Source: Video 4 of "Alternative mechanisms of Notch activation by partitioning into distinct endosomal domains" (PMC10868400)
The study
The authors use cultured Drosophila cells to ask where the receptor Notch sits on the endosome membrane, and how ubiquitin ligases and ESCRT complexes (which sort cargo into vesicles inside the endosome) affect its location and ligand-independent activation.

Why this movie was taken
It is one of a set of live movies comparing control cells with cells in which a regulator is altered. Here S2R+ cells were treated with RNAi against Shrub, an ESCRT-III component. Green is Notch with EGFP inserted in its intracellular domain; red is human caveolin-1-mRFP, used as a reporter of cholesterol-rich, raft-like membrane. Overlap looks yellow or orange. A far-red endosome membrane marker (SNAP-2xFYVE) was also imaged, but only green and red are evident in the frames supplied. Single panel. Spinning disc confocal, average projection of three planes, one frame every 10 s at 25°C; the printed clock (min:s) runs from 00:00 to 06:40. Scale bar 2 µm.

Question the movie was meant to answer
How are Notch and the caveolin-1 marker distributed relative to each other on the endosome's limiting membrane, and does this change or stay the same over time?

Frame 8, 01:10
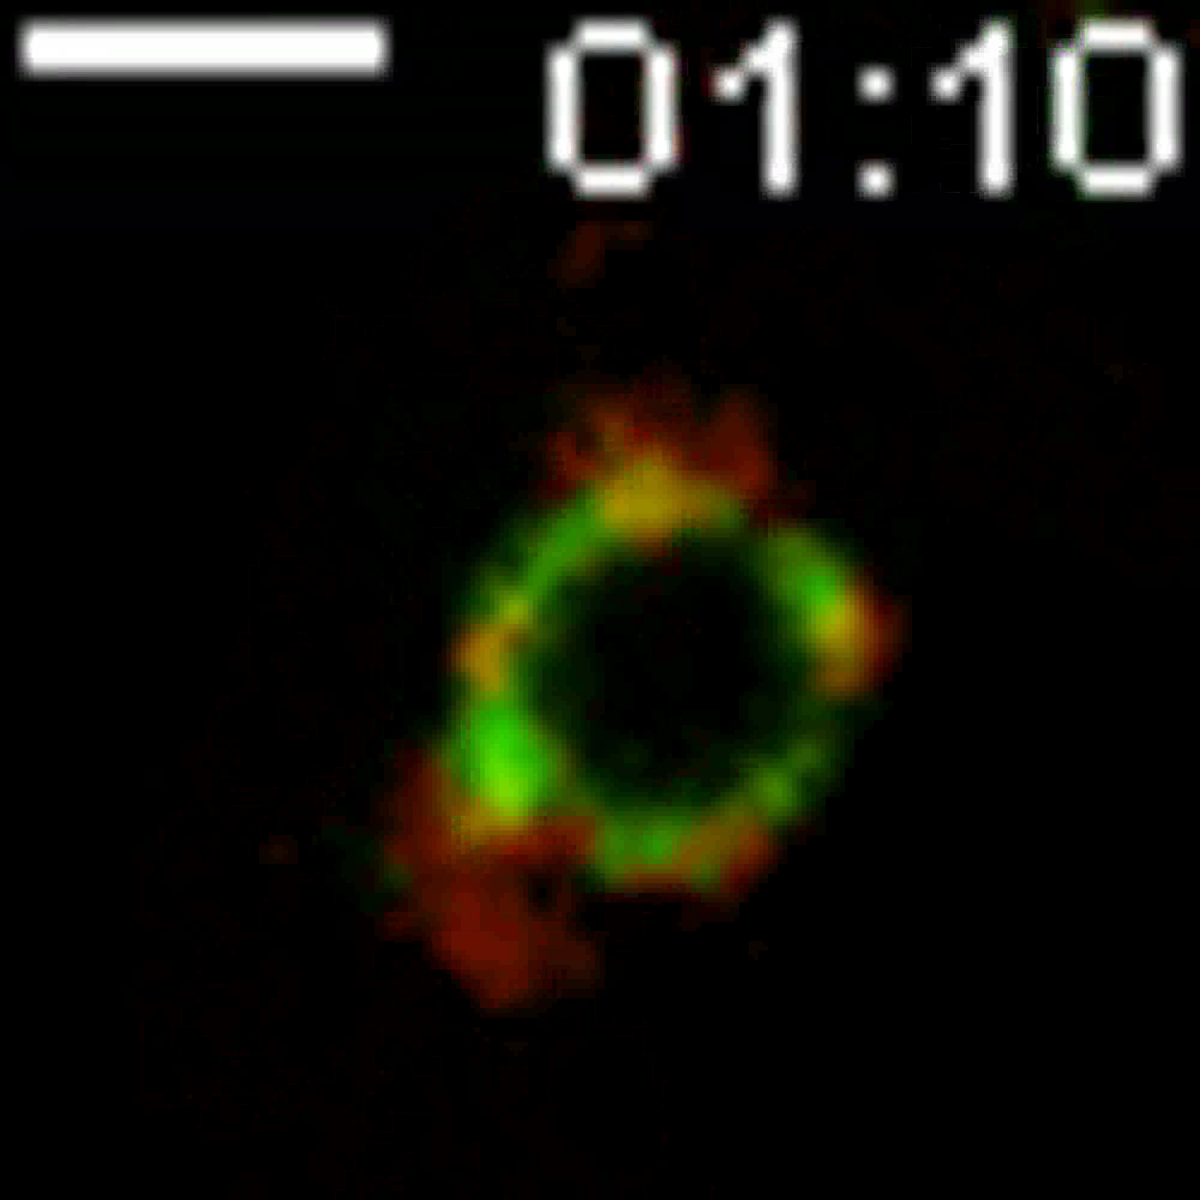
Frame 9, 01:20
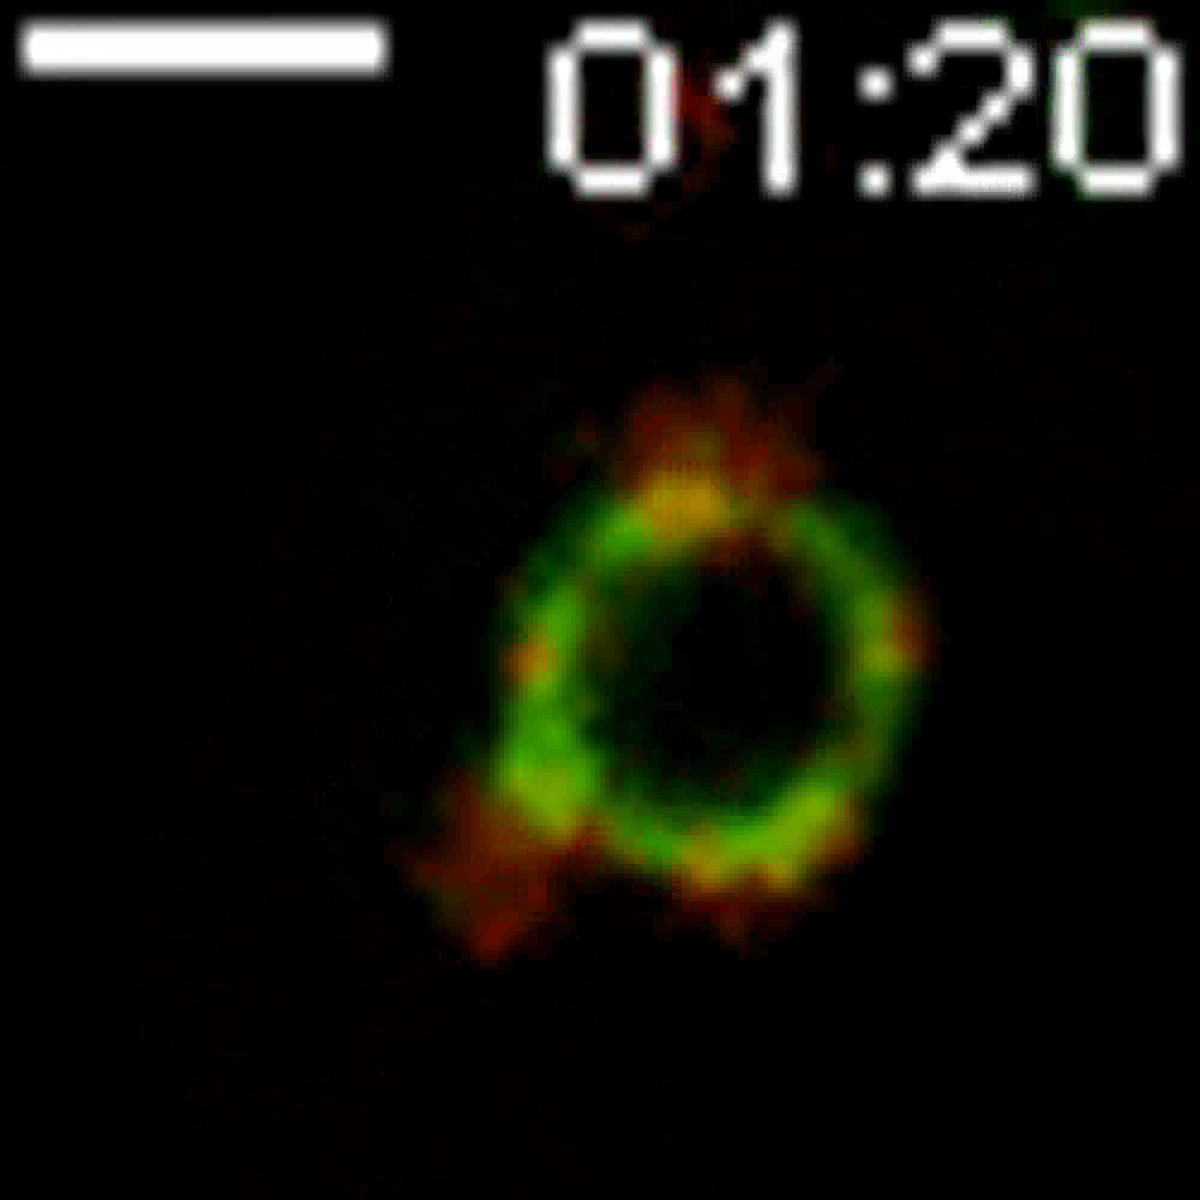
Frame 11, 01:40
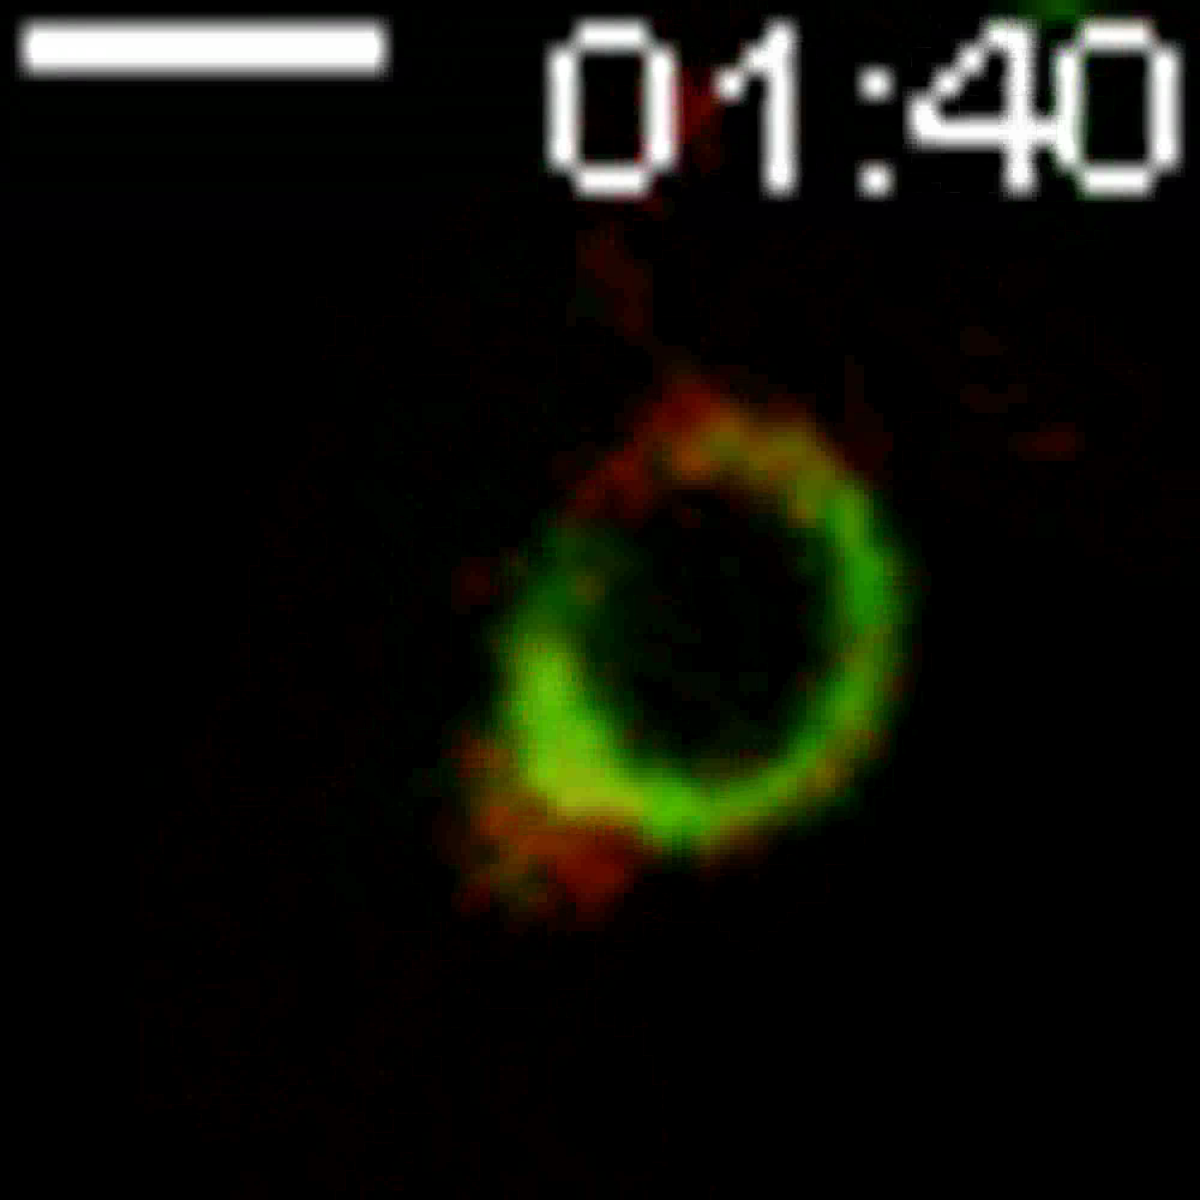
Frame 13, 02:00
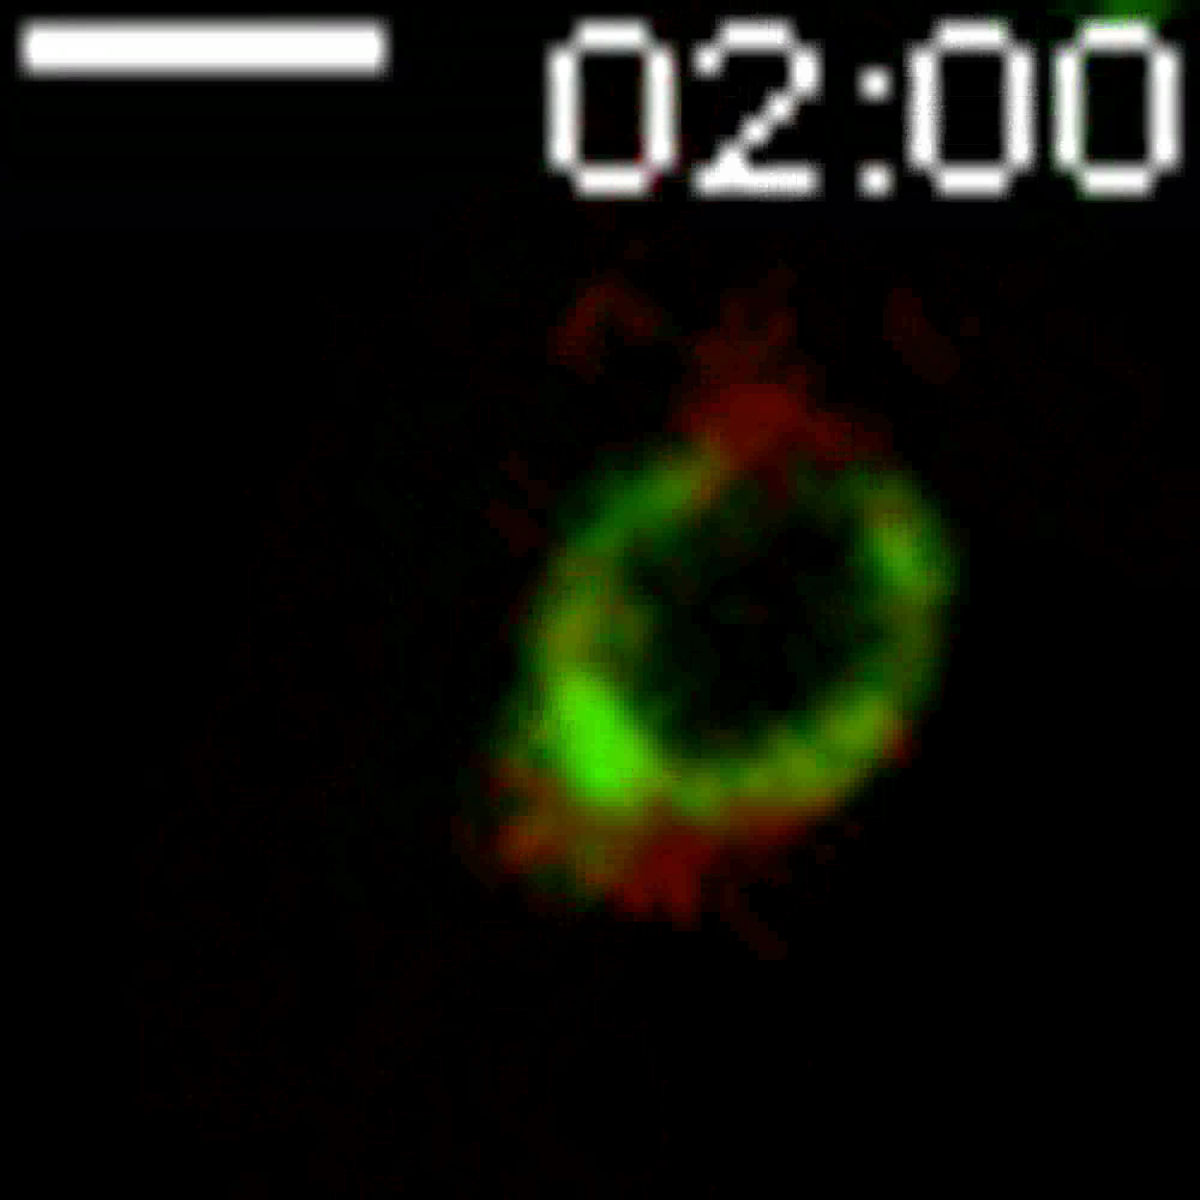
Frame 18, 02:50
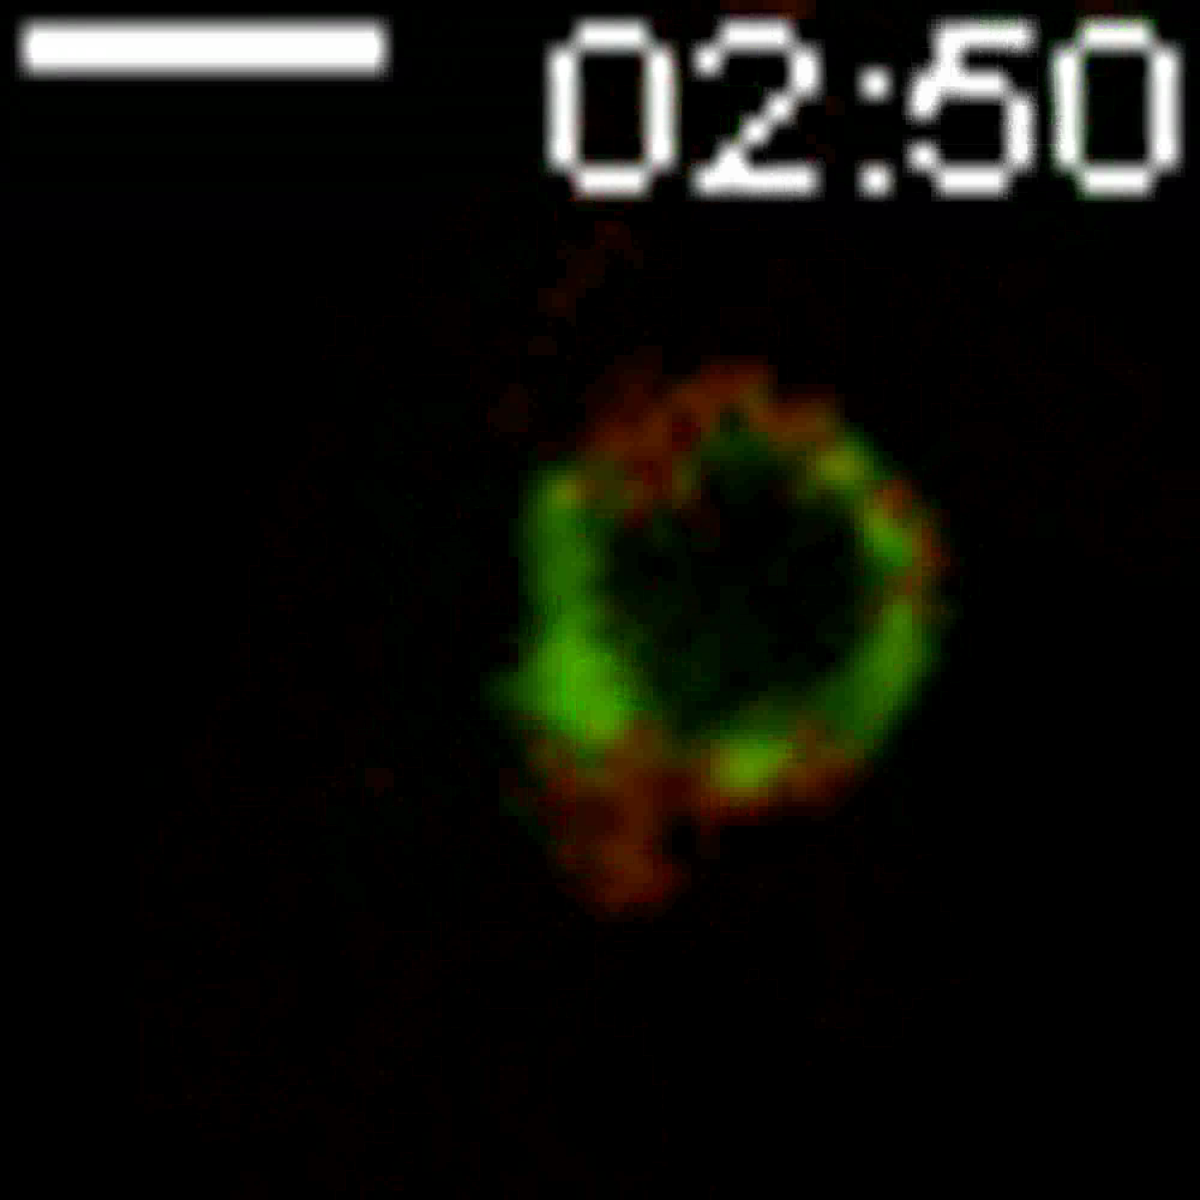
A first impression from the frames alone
The dense Notch domain moves off the contact against the drift of both caveolin-1 sites, and survives away from it. Seen: at 01:10-02:00 the densest Notch lies almost directly behind the caveolin-1-rich neighbour. By 05:20 it sits well round the rim, with Notch-poor, caveolin-1-rich membrane between it and the contact. Over the same minutes the cap and the contact both shift in the opposite rotational sense, so the crescent approaches the cap. The crescent still re-forms as one compact domain (03:20, 04:30, 05:20). Inference: rigid rotation cannot give opposite drifts, and a contact that recruits or pins Notch fits poorly with a cluster that persists after moving off it. The domain may maintain itself (coat, ubiquitin-dependent crosslinking, a protein condensate or a lipid phase), while the two caveolin-1 sites share a separate external or cytoskeletal frame. This revises the notes' idea of a contact-favoured site.

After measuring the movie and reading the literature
Dense Notch patch parts from caveolin-rich membrane
On the one endosome filmed without Shrub, the brightest Notch patch ends up apart from the caveolin-rich neighbour it started beside. This is the separation the authors already show, and a sustained drift in opposite directions is not supported by step-by-step tests.

What could not be tested comes first. The movie holds one endosome in a three-plane average without the far-red rim, so out-of-plane roll cannot be excluded, and no second Shrub-depleted endosome was available. The test of sustained opposite drift came out against the claim: in 50-second steps the Notch crescent and its caveolin-rich neighbour move oppositely in only 6 of 21.

What is seen, in 1 of 1 endosome, is a parting. The crescent lies 11-23 degrees from the neighbour in frames 12-15 and mostly 60-85 degrees away in frames 24-34. A second rim fit agrees. By 05:20 caveolin-rich, relatively Notch-poor membrane lies between them. From frames 13-17 to 27-33 the Notch profile shifts 36 degrees and caveolin 6-12, so one in-plane rotation does not explain it. Uniform bleaching cannot move a peak, although bleaching is heavy.

Straight-line slopes over frames 8-33 do have opposite signs. But early on crescent and neighbour turn the same way, and later the crescent goes back while the cap is about still. Even this split depends on where it is placed: the cap joins the early turn clearly only for splits at 16-18, and the neighbour's late slope changes sign for splits at 22-24. The two caveolin sites do not step together.

Nor does the crescent simply slide. Its cap-side edge settles by 03:00 and its contact-facing edge retreats. A second Notch patch is brightest in three middle frames, then fades. After 05:20 the movement reverses, and two outside caveolin sites appear.

None of four other movies shows sustained counter-movement. With VPS4EQ, 0 of 5 block steps are opposite and the crescent stays by its neighbour; with Tsg101 loss 1 of 3 is, by 3 degrees at low correlation. Control and Deltex were judged by eye. In the Deltex movie a compact Notch cluster lasts apart from caveolin, so that part is not new.

The paper reports the main event. Fig. 7B marks this crescent and cap as separated from 04:00, the legend calls it lateral migration, and Fig. S5B plots it. Figs 1, 6, 10, S3 and S4 add no drift or contact. Coat-held cargo domains are known elsewhere. Left over are the retreating edge and the reversal in one endosome. I favour published segregation on a turning endosome (about 65%) over roll (about 27%). Whether a coat, condensate or lipid phase holds the patch is untested.

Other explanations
(1) Out-of-plane roll or focus change of a fixed 3D pattern, plus caveolin neighbours arriving, merging or splitting: about 27%. For: three-plane average; the rim opens and closes; outside caveolin shows two sites at 207-210 and 250-270 in frames 38-41, so the contact's identity is uncertain; a second Notch patch comes and goes; reversal. Against: Notch and caveolin profiles shift by different amounts with good correlation, though roll can hide or reveal each differently. The deciding test, 3D tracking, cannot be run. (2) A self-maintaining Notch domain sliding against two caveolin sites in a shared external frame: about 6%. For: crescent contrast stays 1.5-3.2 times the rim median; opposite overall slopes. Against: opposite steps in 6 of 21 for the contact; contact and cap do not step together (correlation -0.14); flat rim-contact drift; a second patch is brightest in 3 frames; reversal. Coat, crosslinking, condensate and lipid phase are all untested. (3) Bleaching, scaling or centre error makes the whole effect: about 2%; two fits agree, 40 of 40 jittered runs keep the late signs, and uniform bleaching cannot move a peak. One rigid in-plane rotation does not explain the later frames, because the profile shifts differ.

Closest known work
Nearest: PMC10868400 (opened): the same endosome, crescent already marked as separated; left as new are only the neighbour's position, retreat of the contact-facing edge and the reversal, in one endosome. PMC6062606 (opened, passages): HRS/clathrin concentrates receptor cargo in a sorting microdomain in human cells; no angular drift or caveolin in the passages read. PMC9642905 (opened, passages): adjacent ESCRT-0 and recycling microdomains on large worm endosomes kept apart by RME-8/SNX-1; no counter-movement in the passages read. PMC6195632 and PMC10243584 (search abstracts only): contact sites affect cargo sorting; no moving Notch domain in the abstracts.

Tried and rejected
Sustained opposite drift: 50-s steps are opposite in 6 of 21 for the contact, 8 and 10 of 21 for the cap, so rejected as a continuous process. Clean two-episode account: weakened, since same-sense turning of all three markers depends on splitting at 16-18. Shared caveolin frame: step correlation -0.14, no support, though tracking noise could hide it. Centre error: second fit agrees and 40 of 40 jittered runs keep crescent and outside-contact signs; the cap's sign is not robust (rim mean -0.1, sd 1.4). Rim caveolin as contact tracker: flat, disagrees with the outside tracker. Second Notch patch as a co-rotating marker: slope -0.6 deg/min, interval spans zero. Duplicate frames: none.

